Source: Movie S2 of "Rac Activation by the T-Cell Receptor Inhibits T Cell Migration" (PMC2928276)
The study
The authors use cultured human T lymphocytes, activated with phytohemagglutinin and IL-2, to test how triggering the T-cell receptor (TCR) affects cell shape and movement, and which signalling proteins are involved.

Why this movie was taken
T cells on a surface coated with ICAM-1, an integrin ligand on which they migrate, were given 6 µm polystyrene beads coated with anti-CD3 antibody (OKT3), which engages the TCR. A companion movie uses control beads coated with anti-CD28. This is a single greyscale transmitted-light view, with no fluorescent marker and no labels; both T cells and beads may be in view. Time-lapse was taken with a 20× objective. The caption gives 1 frame per 30 s for 15 min, but the file has 45 frames, so the exact duration is unsure. No clock or scale bar is printed.

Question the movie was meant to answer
What do the shape and movement of a T cell look like before, during and after contact with an anti-CD3-coated bead?

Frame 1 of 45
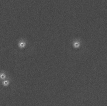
An activated human T cell crawls on ICAM-1 by binding it through the integrin LFA-1. In other work, such cells are polarised: actin polymerisation pushes out a flat lamellipodium at the front, LFA-1 links the actin to the substrate, and myosin II contracts the rear, which trails as a uropod, giving speeds of roughly ten micrometres a minute. The anti-CD3 beads mimic an antigen-presenting surface, since OKT3 clusters the TCR complex and starts Lck and ZAP-70 signalling, calcium entry and actin remodelling. This "stop signal" would be expected to make a T cell give up its front-rear axis and reorganise around the contact. The experiment asks whether a bead alone, with the integrin ligand still underfoot, is enough to do that.

At present the system seems to be in its pre-contact state. The four objects in view, two of them side by side, are compact, round and nearly identical, with no lamellipodium or tail, so they are most likely the 6 µm beads rather than cells, which would vary more in size and outline. No T cell can be recognised on the open ICAM-1 between them, so TCR engagement has probably not begun here, although a very thin, low-contrast cell could be missed.

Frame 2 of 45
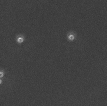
No T cell is yet seen meeting a bead, so there is still no evidence of TCR engagement. All four round bodies have shifted the same general way, but unequally: the right-hand one by about its own diameter, the other isolated one by less, while the lower member of the pair swung around its partner. Stage drift alone would move all of them equally, so at least some moved independently.

The simplest explanation is probably that loose beads, not yet held by a cell, are being carried or rolled by residual flow after they were added. If each body is a 6 µm bead, the largest step is roughly 7 µm, which a T cell could also cover in one 30 s interval, so rounded cells are not excluded. However, none shows a leading edge or uropod, and LFA-1-driven crawlers would more likely head in different directions. The first note's bead identification therefore stays likely but unproven.

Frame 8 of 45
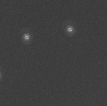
No T cell is yet recognisable, and neither body in full view builds a front or uropod, so nothing here shows TCR engagement or a stop response. The two now behave differently: the left one creeps fairly steadily by about its own diameter, while the right one wanders, going toward its neighbour, back, and then away to the side, at roughly half to nearly one diameter per frame. They never touch. The adjacent pair left the view, and only a blurred edge of a body is back at that border.

This weakens the earlier idea that shared flow alone moves them. If these are 6 µm beads and frames are 30 s apart, the right one's steps are about 3–5 µm, near what Brownian motion plus slight flow could give a loose bead. A T cell can crawl that fast too, so a rounded cell, or a bead towed by an unseen one, remains possible. Their matching change in ring and halo is probably focus drift, not cell reshaping.

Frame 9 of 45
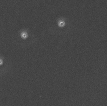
No TCR engagement or stop response is visible: no T cell with a front or uropod can be recognised, and the round bodies stay compact and well apart. They are displaced in broadly the same direction but very unequally. The left body moves about half its diameter, the right one reverses its sideways excursion and covers more than one diameter, and the body at the border, if it is the same one, goes nearly two.

If these are 6 µm beads 30 s apart, the two larger steps, roughly 8–11 µm, exceed what diffusion would usually give. That weakens the Brownian explanation in the last note and brings back a shared drift or flow, with the left bead perhaps held back by weak adhesion. Fast-crawling, rounded T cells, or unseen cells towing beads, remain possible. All three bodies now show a similar dark-centred ring, which fits a focus change better than cell reshaping.

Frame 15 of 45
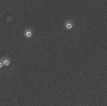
No T cell meets a bead yet, and TCR engagement remains unseen. The three tracked bodies first shift a little unevenly, then from frame 11 to 15 each moves about one diameter in the same direction, with unequal sideways wander. If they are 6 µm beads at 30 s intervals, this best fits loose beads sharing a slow flow or stage drift, with Brownian jitter of a few micrometres per frame on top. None forms a front or uropod. Because the left body now travels as far as the others, the last note's suggestion that adhesion held it back looks weaker.

The drift also brings a second, matching ring in against the border body, probably the original pair returning still stuck together. Beads can clump by themselves, so this need not be a cell–bead contact.

A faint disc of about bead size has appeared beyond the left body. It may be a bead sinking toward focus, or a low-contrast T cell; sharpening into the same ring would favour the bead.

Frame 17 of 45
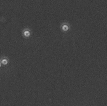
No T cell has yet been seen engaging a bead: no front, uropod or spreading contact appears on the ICAM-1, so a stop response cannot be judged. The left body and the visible member of the pair make almost the same small steps, first hardly advancing and then shifting about a quarter of their diameter together, which fits shared drift. The right body goes further, about half a diameter overall with an extra sideways step, as a loose bead jittering on top of that drift might. The pair stays close together while its outer member swings and returns, so the two are probably loosely stuck beads.

The faint disc travels about one diameter, faster than most of the rest, and reaches the border, where it is partly cut off. It has not sharpened into a bead-like ring, but its dimming there cannot be read as real fading, so the sinking bead remains possible. Its faster travel would suit a bead or cell suspended at another height, where flow may be stronger; a dim crawling T cell is not excluded.

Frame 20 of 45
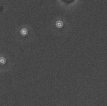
The first plausible T cell now reaches the field, but TCR engagement has not begun. A dark, smoothly curved body with a bright halo enters at the border above the right-hand bead in frame 20. Its visible part is already about 1.6 bead widths across, roughly 10 µm if the ringed bodies are 6 µm beads, which suits an activated T cell better than a bead. Only its edge is in view, with no clear lamellipodium, and more than two bead diameters separate it from the nearest bead. It could be a crawling cell or one drifting above the substrate; its arrival coincides with a focus change, so a defocused object is also possible.

The three ringed bodies take on the same target-like pattern together, which strengthens their identification as beads. They jitter back and forth until frame 19, then shift unequally: the right one nearly one diameter, the other two about a third. Loose beads moved by flow and Brownian jitter still fit; nothing shows a cell pulling them.

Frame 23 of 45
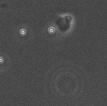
The body that entered at the border is now recognisable as a migrating T cell, so the earlier alternatives of a drifting or defocused object look unlikely. Its broad, dark body leads, with a thin point extended beside the right-hand bead in frame 22, while a rounded knob trails in a bright halo, probably the thick uropod. The knob is nearly bead-sized, so a bead already carried at the rear is not excluded. With 6 µm beads and 30 s frames, the cell covers roughly 8 µm per frame, about 15 µm/min, as expected for LFA-1-driven crawling on ICAM-1.

By frame 23 the cell has turned toward the bead, its edge almost touches it, and the knob sits closer to a more compact body. TCR engagement may be starting, but no stop is visible yet. The bead moves over one diameter along the cell's general direction, while the left bead barely shifts; an unseen thin lamellipodium may be pushing it, though its earlier jumps were similar.

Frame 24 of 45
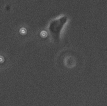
The T cell stays polarised and motile beside the bead, so no stop response has developed yet. From the compact shape of the last frame it stretches to roughly 20 µm (taking the bead as 6 µm), and the end opposite the rear knob thins and fades into the background past the bead. That end is probably a flat, actin-driven lamellipodium gripping ICAM-1 through LFA-1. The knob is now dark and tapered with no bead-like rings, which favours a uropod over the carried bead considered earlier.

The bead shifts about 7 µm, close to the cell body's own displacement, and stays against its flank while the other two beads barely move. This strengthens the case for contact: the cell is pushing the bead or holding it through OKT3-bound TCR. TCR signalling may therefore have begun, but one shared step cannot separate binding from pushing.

A large faint ring nearby shrinks and sharpens, probably a suspended bead or cell settling toward the surface.

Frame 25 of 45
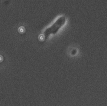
The T cell now brings its front end to the bead, which suggests that TCR engagement is beginning at the leading edge. The front, which pointed past the bead, has swung round to it. The body is narrower and straighter, about 22 µm long on the 6 µm bead scale, and a thin dark process lies directly against the bead. The notch on the opposite flank probably marks where the earlier front withdrew, so actin growth may have shifted to the contact side. OKT3-triggered signalling could do this, but so could ordinary lamellipodial turning.

The bead moves about 3 µm, in a different direction from the small shift shared by the other two, and stays at the cell's tip, which supports pushing or attachment. The uropod end barely advances. That could be an early pause, but one interval is not a stop, and the cell remains elongated rather than rounding.

The faint ring nearby has sharpened around a dark, oval centre unlike a bead's, so it is probably a second T cell settling.

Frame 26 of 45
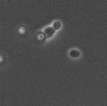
The T cell shortens onto the bead: its rear moves up by roughly 5 µm while the front gains little ground, so its length falls from about 22 to 18 µm on the bead scale. Actomyosin contraction at the back is probably continuing while front extension stalls, as an early TCR-driven stop would look, but ordinary crawling also alternates extension and retraction. A dark rim now borders the bead on its upper and cell-facing sides, suggesting that membrane is spreading around it, perhaps as OKT3 clusters the TCR and drives local actin growth. The bead itself shifts only about 1 µm.

The cell is not yet rounded: a narrow neck separates a compact body from the rear knob. That knob is now circular, bead-sized and faintly ringed, so frame 24's preference for a uropod over a carried bead looks less secure.

The second body has become a dark oval, about 8 by 6 µm, supporting a T cell settling onto the ICAM-1, still without a clear front.

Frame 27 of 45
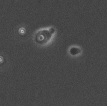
The T cell has drawn itself onto the bead and closed around it, so the contact now looks like real engagement rather than pushing. Its outline passes 1–2 µm beyond the bead's far side, and the body broadens from about 9 to 12 µm as the cell shortens. Its projected area hardly changes, at roughly 130–140 µm² with the bead included, so the cell is rearranging around the contact rather than clearly spreading further over the ICAM-1. Local actin growth fed by OKT3-triggered TCR signalling is the likely cause. The body also pales, which could mean thinner cytoplasm or simply light scattered by the bead. Whether the membrane lies under, over or around the bead cannot be told from this view, and an ordinary front sliding beneath it would look similar.

The rear knob advances about 6 µm while the bead moves only about 1 µm. Actomyosin is therefore probably still hauling the back in. Arrest is not yet shown, because the rear remains polarised. The knob has shrunk below bead size and lost its ring, which again favours a uropod over frame 26's carried bead.

The second, settling cell becomes teardrop-shaped and shifts about 2 µm, perhaps starting to polarise without a bead.

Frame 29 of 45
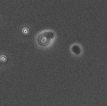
The T cell is losing its front-rear axis around the bead, the clearest sign so far of a TCR-driven stop. The uropod knob is pulled in mostly by frame 28, its distance from the bead falling from about 11 to 7 µm, then changing little. The cell shortens from about 19 to 15 µm and its outline becomes nearly round. Since no new front forms beyond the bead, actomyosin is probably finishing the rear retraction without renewed forward crawling. The cell and bead move only about 3 µm, mostly shared with the free beads, so net migration is small, though two intervals cannot prove a lasting arrest.

The cell is compacting rather than spreading: its projected area does not grow, and falls slightly to roughly 110 µm² with the bead included. The bright halo, broken along thin parts of the margin during crawling, now runs round the whole cell, as expected of a steeper, thicker edge. A pale, slightly granular zone surrounds the bead. It may be thinned cytoplasm, but light scattered by the bead could look the same. A thick, dark lump persists on the former rear side and may hold the nucleus and the remnant uropod.

The second, bead-free cell stays dark and compact and loses its tapered end, so its suggested polarisation in the last note was not sustained.

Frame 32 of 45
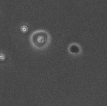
The T cell has now lost its visible front-rear axis and become radially symmetric around the bead, strengthening the case for a TCR-triggered stop. The dark rear lump draws in slowly through frames 30 and 31, then is gone by frame 32, when the still egg-shaped outline becomes a circle about 13 µm across with the bead at its centre. The uropod remnant has probably been absorbed by cortical contraction, with the nucleus perhaps shifted beneath the bead. The circle covers about 130 µm², no more than the cell covered while crawling, and a strong halo encloses it completely. This fits a cell rounding up evenly around the bead better than a thin margin spreading over the ICAM-1 in all directions, although a very thin, low-contrast skirt could be missed.

Relative to the free beads, the engaged bead moves only about 2.5 µm over three intervals, against roughly 8 µm per frame during crawling. Its blurred centre, while the free beads stay ringed, suggests a changed height or covering cytoplasm; this view cannot distinguish a bead on top from one being engulfed.

The bead-free second cell stays compact, wandering and partly returning without spreading. It is a poor control because it never clearly polarised.

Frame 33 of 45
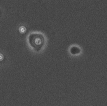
The T cell remains bound to its bead but breaks the radial symmetry described in frame 32, so that symmetry was transient rather than a settled end state. The cell changes from a circle to a rounded triangle, about 13 by 15 µm on the bead scale. One corner draws out into a small dark point, while the opposite edge flattens. The flank nearer the free bead darkens, and the engaged bead now sits off-centre. The cortex is probably protruding and contracting unevenly, with thicker cytoplasm gathering on that flank. The point could be a new protrusion or a retraction fibre still held by LFA-1.

The engaged bead moves only 1–2 µm relative to the free ones, well below crawling speed, so the stop still broadly holds. This one interval cannot tell restless remodelling in place from early repolarisation. The cell's edge comes closer to the free bead without touching it.

The second cell stays compact and shows no clear polarity.

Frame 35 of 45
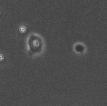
The T cell keeps remodelling around its bead without resuming real migration. The dark point seen in frame 33 swings round the rim by about 4 µm and then about 2 µm, and by frame 35 it is a paler, blunter corner where the halo is broken, as thin membrane would look. A retraction fibre pinned by LFA-1 should stay put on the ICAM-1, so a small actin-driven protrusion travelling along the margin now seems likelier than frame 33's alternative.

The opposite side draws in slightly and the cell narrows to an oval of roughly 11 by 16 µm. The engaged bead shifts toward the protrusion by about 2.5–3 µm over two intervals relative to the free bead, against roughly 8 µm per frame during crawling. Weak repolarisation is possible, but no uropod re-forms and the wandering protrusion suggests that no stable front has been established.

The second cell moves about 4 µm while staying compact and without a front, more like a loosely attached cell drifting than a crawler.

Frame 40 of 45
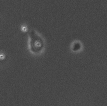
The T cell is repolarising with the bead still attached, so its symmetric shape now looks transient, though the stop itself is not clearly over. The frame 35 protrusion blunts and is withdrawn by frame 38. Meanwhile a new one grows from the opposite margin, beside the free bead, turning the cell into a teardrop about 18 µm long. Its tip advances fastest around frame 39, by 3–4 µm, then broadens and fades into the background where the halo is broken, as a thin lamellipodium would. This replacement makes competing fronts likelier than frame 35's single travelling protrusion.

Actin growth has probably concentrated at one pole despite continued OKT3–TCR contact. Relative to the free bead, the engaged bead moves about 2 µm away until frame 38, then about 1 µm back, and the rear edge draws in slightly at the end. That is too little to show renewed crawling. The tip stops about 2 µm short of the free bead, without clear contact.

The bead-free cell stays compact, drifting about 4 µm.

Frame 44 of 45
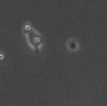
The repolarised T cell reaches the second bead with its front and probably captures it, while still carrying the first. The front is broad and pale beside this bead, and by frame 42 its dark tip lies at the bead's edge. By frame 43 the bead has shifted about 2.5 µm along the front, while the more distant bead moves under 1 µm. By frame 44 it has jumped another 4–5 µm, reversing course, onto the cell's tip, and the cell's outline runs up to a dark, faintly haloed rim around it. Contact has therefore probably begun by frame 43. Membrane gripping the bead through OKT3–TCR contact would explain this, although earlier in the movie loose beads jittered as far. Frame 40's "without clear contact" no longer holds.

The first bead moves about 4 µm frontward over four intervals, still far slower than the original crawling. It may be carried by slight body advance or internal rearrangement. The rear narrows from a rounded edge to a dark point, perhaps a small tail held by LFA-1, without clearly advancing overall. Polarity has therefore partly returned without proven release from the stop.

The bead-free cell stays compact.

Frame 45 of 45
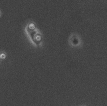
The T cell now holds both anti-CD3 beads within one shortened outline, which makes the capture suggested in frame 44 much more likely. The second bead shifts about 3 µm inward relative to the free bead, and the cell margin now runs past it on both flanks. Membrane has probably spread around or beneath it through OKT3–TCR contact. Its changed bright pattern, unlike the free bead's ring, suggests a new height or overlying cytoplasm, though internalisation cannot be judged.

The rear point draws in by about 4–5 µm and the beads come closer together, from about 13 to 10.5 µm between centres, while the front gains little ground. The cell shortens from about 26 to 21 µm. Actomyosin is therefore probably contracting the cell around its contacts rather than restarting fast crawling.

Across the movie, a migrating T cell halts, rounds, then repolarises without regaining its pre-contact speed. The beads never detach, so behaviour after release remains untested, and attributing the response to the TCR needs the CD28 control.

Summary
An activated T cell crawls on ICAM-1 through LFA-1, with actin pushing the front and myosin II contracting the rear. In other work, TCR clustering by OKT3 starts Lck and ZAP-70 signalling that rebuilds this machinery, and TCR recognition halts migrating T cells (PMC4649030). Times assume 30 s per frame; if the movie lasts 15 min, they shrink by about a third.

For the first 9 min only jittering, drifting beads are recognisable. A T cell appears at the border at about 9.5 min (frame 20) and crawls in, polarised, at roughly 15 µm/min, a normal speed for human T cells on ICAM-1 (PMC2994845). Its flank meets a bead by 11.5 min (frame 24) and its front by 12 min (frame 25). It then pulls in its rear, closes around the bead and is circular by 15.5 min (frame 32), with little net movement. Symmetry breaks at 16 min (frame 33), and by 19.5 min (frame 40) a new front has grown on the opposite margin. This front probably touches a second bead by 21 min (frame 43), and one outline holds both beads at 22 min (frame 45). A bead-free second cell stays compact.

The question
The movie answers this partly. Before contact, the T cell is elongated and fast, with a front and trailing rear (frames 22–24). During contact it shortens, loses its uropod, rounds around the bead, and nearly stops (frames 25–32). It then remodels in place and repolarises without regaining its earlier speed (frames 33–45). "After" is answered only as time since first contact, because neither bead is released.

One cell followed for about ten minutes after contact shows the sequence clearly, but not how typical it is. The anti-CD28 companion looks different: a T cell with a bead at its rear keeps crawling, roughly 15 µm per frame over eight intervals, and touches and leaves another bead without stopping or rounding into a circle. A bead alone therefore need not stop a T cell, which favours a TCR effect, but more cells and a signalling readout are needed.

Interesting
The cell repolarises while its first bead stays attached (frames 33–45). TCR signalling may fade, or a new front may outcompete the contact. The companion movie of a CD3-pretreated cell also shows several protrusions coming and going with little travel, which fits competing fronts. The shape change is clear, the cause a guess. Calcium imaging alongside an actin reporter, with or without Lck inhibition after arrest, would test this.

The new front takes up a second bead (frames 40–45). An engaged T cell may thus still scan and make further contacts. Uptake is likely, but the bead may have jittered into reach and stuck without TCR binding. Offering anti-CD28 or uncoated second beads, and imaging ZAP-70 recruitment at each contact, would separate these.

The cell stops by rounding around the bead without gaining area (frames 27–32). Its outline covers roughly 110–140 µm², no more than while crawling, and its halo closes all round, as at a steep margin. Loss of the lamellipodium with cortical contraction would do this, or the cell may be drawing itself up around the bead as a phagocyte would. The lack of visible expansion is fairly certain; cell height, any very thin margin and bead position are unknown. Confocal imaging with a membrane dye, staining of OKT3 still exposed outside the cell, and myosin II inhibition at contact would help.

